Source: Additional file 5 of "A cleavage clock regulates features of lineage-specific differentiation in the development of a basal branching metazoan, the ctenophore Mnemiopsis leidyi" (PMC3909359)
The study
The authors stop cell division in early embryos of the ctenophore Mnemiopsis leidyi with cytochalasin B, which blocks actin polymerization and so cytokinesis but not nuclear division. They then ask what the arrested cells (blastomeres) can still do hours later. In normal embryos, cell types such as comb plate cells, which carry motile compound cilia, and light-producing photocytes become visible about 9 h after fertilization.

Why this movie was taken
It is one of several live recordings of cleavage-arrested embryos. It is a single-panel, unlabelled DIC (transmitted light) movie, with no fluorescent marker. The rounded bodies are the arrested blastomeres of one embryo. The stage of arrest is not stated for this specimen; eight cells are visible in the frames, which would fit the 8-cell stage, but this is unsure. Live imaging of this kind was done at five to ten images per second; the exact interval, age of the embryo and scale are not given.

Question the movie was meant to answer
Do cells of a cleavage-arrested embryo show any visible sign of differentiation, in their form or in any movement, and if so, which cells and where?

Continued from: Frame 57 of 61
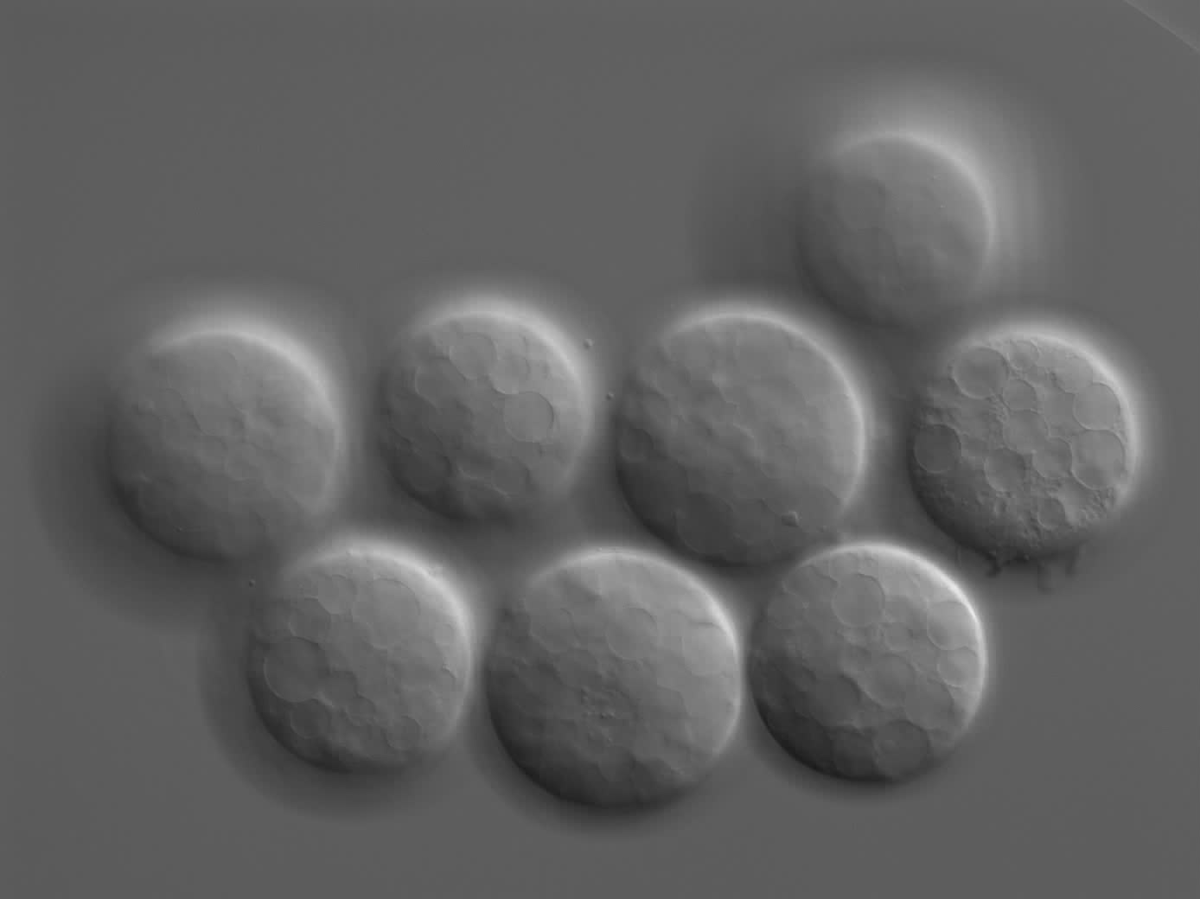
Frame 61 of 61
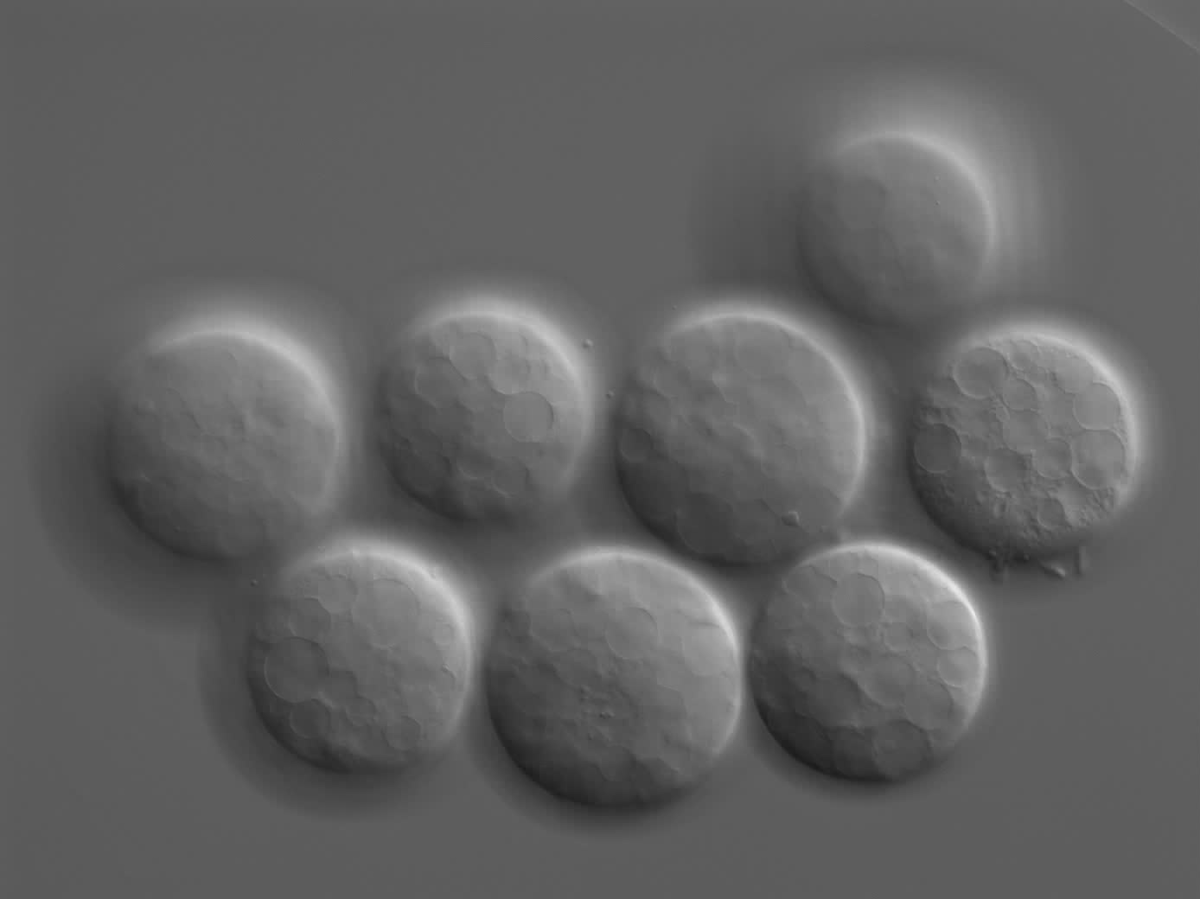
The ciliated blastomere ends the movie still beating. Its pair of cilia, folded at frame 57, is out at 58 to 60 but leaning slightly toward the neighbouring blastomere, then blurred and leaning at 61, so a new stroke has probably begun. Of the farther two, the nearer one is strongly tilted at 58 and 61 and more outward at 59, while the farthest stays outstretched throughout, the reverse of frame 49. At 60 the nearer one is smeared into a fan, as if it swept through an angle within the exposure. This strengthens the case for a separate dynein rhythm in each cilium, though strokes between images may be missed.

The ciliated cell has fine granules between its yolk inclusions, beneath these cilia and also along the flank facing its large neighbour; they could be basal bodies or mitochondria, but DIC cannot tell, and the other cells lie at different focal depths.

One arrested cell has therefore built and powered motile cilia without further cytokinesis, consistent with inherited determinants. A normal 8-cell embryo has four E cells, so if arrest was at that stage, other E cells may be unciliated or have cilia out of focus. The other seven show no clear differentiation; photocyte fate cannot be judged here.

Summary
Cytochalasin B blocks the actin-based contractile ring, so these blastomeres cannot divide, but it leaves microtubules and dynein able to build and move cilia. Eight rounded, yolk-filled cells remain, and the one at the end of the row carries a few thick projections clustered on one side in frame 1. By frame 9 that cell is repeatedly bending them about fixed bases, so they are almost certainly motile cilia, probably compound ones.

The sampled beat is irregular. The pair nearer the neighbouring blastomere lies folded at frames 2, 8, 17, 24, 30 and 36, six to nine images apart, then more often, at 40, 41, 44 and 50, and it alternates image by image from 49 to 55. The two farther cilia move on schedules of their own, so each group, and perhaps each cilium, probably has its own dynein rhythm. At the stated recording rate, 61 consecutive images would span about 6–12 s. Comb cilia of adult ctenophores can beat 20 to 40 times per second (PMC10272528), so the upright spells may be undersampling rather than rests, and the true frequency cannot be read here.

Fainter filaments also move elsewhere around this cell: one arcs in the gap toward the large neighbour, and thin ones flicker between the pair and the neighbour below. They are probably further cilia of the same cell. The ciliated cell drifts by only about 1–2% of its diameter, no more than some unciliated cells, so its strokes give little net thrust. The other seven cells show no clear cilia of their own.

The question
Yes, at least one cleavage-arrested cell differentiates visibly: the blastomere at the end of the row bears cilia and beats them. Frames 1 and 33 show them outstretched or tilted, frame 17 shows the pair folded against the cell, and frames 50 to 55 show the pair switching posture between images. No clear cilia can be assigned to the other seven in this focal plane.

The movie answers the question partly. It shows clearly that motile cilia work in an arrested cell, but comb plate identity and E lineage are only probable, because no marker or lineage label is present. In a companion recording of an embryo arrested at 32 cells, only cells of the labelled e1 lineage are reported to bear cilia, which makes E lineage more likely here. Cilia out of focus could be missed, the owner of the faint filaments is not certain, and photocyte differentiation cannot be judged.

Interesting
First, the cilia keep no constant phase, and the pair folds in the opposite direction from the others. Their basal bodies may lack shared orientation, or coupling may be weak. I am fairly sure of the independent postures, less so of the cause. High-speed imaging with calcium imaging would test rhythm and control; electron microscopy of basal feet would test orientation.

Second, the clear cilia emerge from one side, but the fainter moving filaments suggest that the cell carries cilia in several separate patches, over cytoplasm with fine granules. An undivided cell may make cilia at scattered sites instead of assembling one plate. The extra movement is clear; its ownership and this interpretation are guesses. Centriole and tubulin labelling, plus a focal series around the cell, would test it.

Third, only one cell is clearly ciliated, although a normal 8-cell embryo has four E cells. The others may be delayed, lack a needed signal, or have cilia out of focus. I have low confidence in any one explanation. Lineage tracing before arrest, followed by tubulin staining and later imaging, would separate them.

